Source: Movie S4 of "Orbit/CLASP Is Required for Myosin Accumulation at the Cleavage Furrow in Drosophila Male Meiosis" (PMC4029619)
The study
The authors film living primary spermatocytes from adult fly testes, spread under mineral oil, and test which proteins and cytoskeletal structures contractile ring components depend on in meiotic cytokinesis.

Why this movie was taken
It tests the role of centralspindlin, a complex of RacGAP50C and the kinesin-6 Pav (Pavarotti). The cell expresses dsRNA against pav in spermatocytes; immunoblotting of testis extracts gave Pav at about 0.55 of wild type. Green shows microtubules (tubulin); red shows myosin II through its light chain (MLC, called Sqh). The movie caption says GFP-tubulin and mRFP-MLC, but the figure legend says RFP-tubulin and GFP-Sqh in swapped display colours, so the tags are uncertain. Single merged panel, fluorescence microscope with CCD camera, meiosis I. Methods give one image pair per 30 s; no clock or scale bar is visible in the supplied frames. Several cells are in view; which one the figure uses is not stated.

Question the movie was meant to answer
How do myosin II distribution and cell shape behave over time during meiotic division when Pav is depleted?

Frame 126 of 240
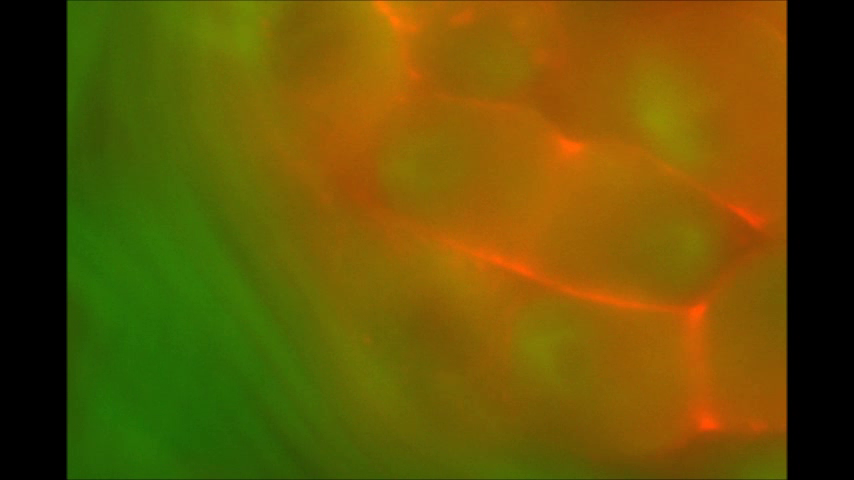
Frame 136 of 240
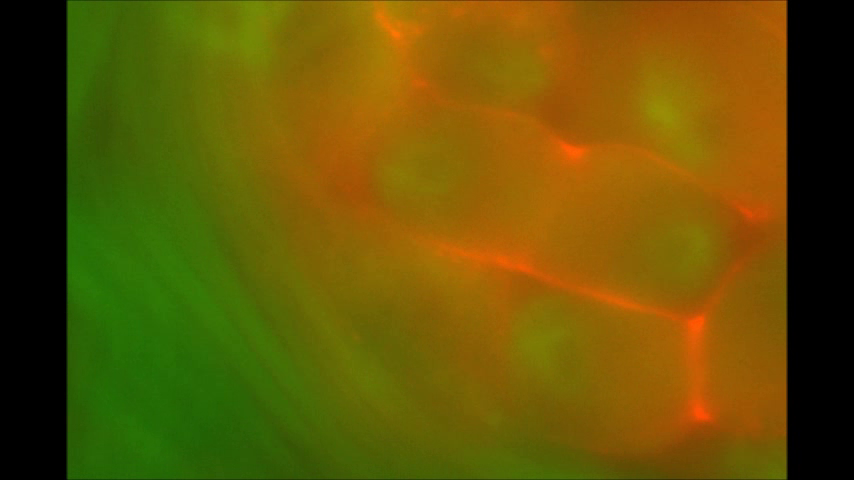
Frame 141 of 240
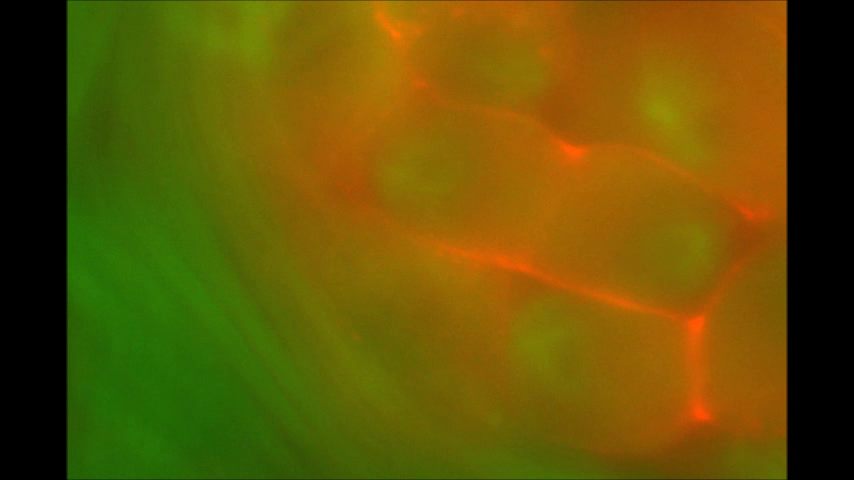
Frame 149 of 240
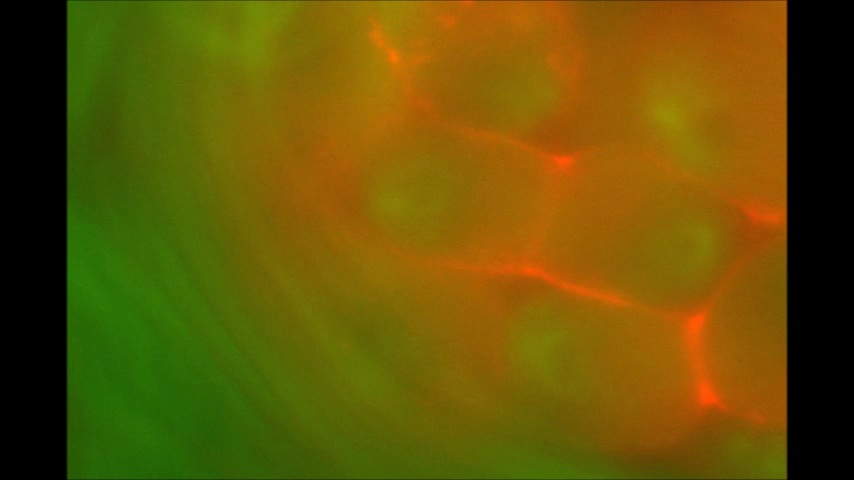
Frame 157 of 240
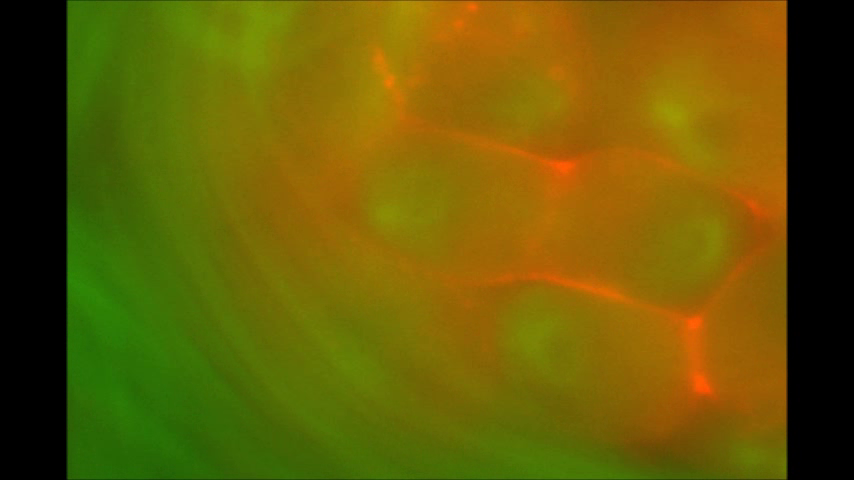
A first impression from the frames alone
A contracting ring reverses: it narrows strongly, then widens while its myosin fades. Seen: the two bright myosin points come together step by step to about 157. Over several later steps (174-203) they move apart, the band dims from the upper side first, and both points weaken. Established: a spermatocyte ring normally stops at a stable ring canal size. Inference: with Pav partly depleted, the remaining signal may suffice to assemble and contract a ring but not to maintain or anchor it, so the requirement would be for maintenance more than recruitment. Losing one side first suggests local detachment. Against this, focus worsens and the cell drifts toward the edge of view.

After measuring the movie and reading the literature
Pav-depleted division ring shrinks, then reopens and fades
In two of two fly sperm-precursor cells followed in this movie, both with less Pavarotti protein, the myosin ring that should pinch the cell in two tightens, then loosens and fades, which the authors already report from this same movie.

What could not be tested comes first: one focal plane, no Pav level per cell, and no second pav RNAi myosin movie. Cause and mechanism are therefore inferred, and the claim covers two cells.

A fly spermatocyte normally tightens a myosin ring and keeps it as a small, stable opening. In this movie, 2 of 2 followed cells tighten and then reopen. In the lower cell the two myosin points close from 164 to 59 px by frame 164 and separate to 123 px by frame 221; in the upper cell they go 154, 94, 123 px, turning later. The 240 frames hold only about 25 images, and after frame 202 the upper point of the lower cell is faint.

The reopening does not look like defocus: the border shared by the two cells keeps a width of 11-14 px throughout, although distant sperm tails lose 11% of their sharpness. It does not look like bleaching either, since whole-field red is flat within about 4%. Tilt cannot be excluded.

Measured the same way, 0 of 3 control rings in S6 reopen (131 to 24, 114 to 23, 115 to 56 px, the last unfinished), while the 1 Pebble-depleted cell in S5 goes 140, 97, 176 px. The orbit7 cell makes no ring, and control S3 stops too early.

Three results limit the first reader's mechanism. Upper-side-first loss occurs in 1 of 2 cells. Myosin on the shared border also falls, from 63.5 to 20.6, so the loss is not special to the ring. In the Pebble cell one side keeps its myosin while the furrow opens. Fading and widening begin in the same image interval, so order does not show cause.

The source paper already says that the ring in pav-depleted cells later disappears, that the furrow halts and regresses, and that centralspindlin is 'required for the maintenance of myosin rather than for its accumulation'. Fig. 2A, which seems to use the upper cell, shows it; Table S2 tabulates it; Fig. 7E shows the parallel loss of Orbit foci. Fig. S2 places Pav at the ring and Fig. S3D gives 0.55 Pav. The nearest other paper opened, PMC11050551, describes one-sided loss of ring myosin followed by reversion in a Sar1-silenced spermatocyte. What is left as new is a separation curve and a second cell. The observation is real; maintenance is the authors' own conclusion; local detachment is untested.

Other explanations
1) Focus shift or ring tilt as main cause, about 0.08. For: single plane, drifting cells, curved lower band from frame 154, 11% fall in sperm-tail sharpness. Against: shared-border width steady at 11-14 px, two cells turning at different times, outline rounding in the Pbl cell. May still bias pixel values.
2) Photobleaching for the fade, about 0.05. For: S6 control red mean drops 48 to 27, so bleaching occurs under this method. Against: in S4 whole-field red is flat within about 4%; it cannot widen a ring, and S6 rings kept closing.
3) General end-of-division loss of cortical myosin, with the ring only one part of it, about 0.3 as a contributor. For: shared-border peak falls 63.5 to 20.6. Against: control rings in S6 keep bright points to the end. No test of control cell-cell borders was made.
4) Pull from the upper neighbour through the shared junction, about 0.2 as a contributor. For: upper point moves with the border (y 323 to 286). Against: the lower point also moves out (y 382 to 407).
5) Phototoxicity or compression, about 0.05. Against: control rings close under the stated same method. Not testable within S4.

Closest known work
PMC4029619 (opened, the source): same movie, phenotype and conclusion. PMC11050551 (opened by passages, 2024, same laboratory): in a Sar1-silenced spermatocyte the MLC ring forms, furrows, loses signal at the lower furrow site and the furrow returns to its initial state; same course and one-sided loss, different gene, read as lost anchoring. PMC8870657 (opened by passages, review): centralspindlin specifies the furrow site; pebble mutant spermatocytes are said not to form F-actin rings or furrows, which differs from the source's RNAi. PMC4006750 and PMC4631508 seen only as search abstracts. Left as new: only the time curve, the second cell, and a one-sided order seen in 1 of 2 cells.

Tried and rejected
Treating 240 frames as independent: rejected, about 25 images. Bleaching: rejected for S4 by flat field intensity, although S6 does lose signal. Defocus: not supported once the border shared by the cells themselves was measured; debris and sperm tails were a weaker proxy and partly went the other way. One-sided loss as a general feature: dropped, 1 of 2 cells. Loss before widening: dropped, both start between frames 164 and 173. Green channel for furrow width: too diffuse. Rates in minutes: not given, because 25 images, 30-s steps and a 30-min figure do not obviously agree.

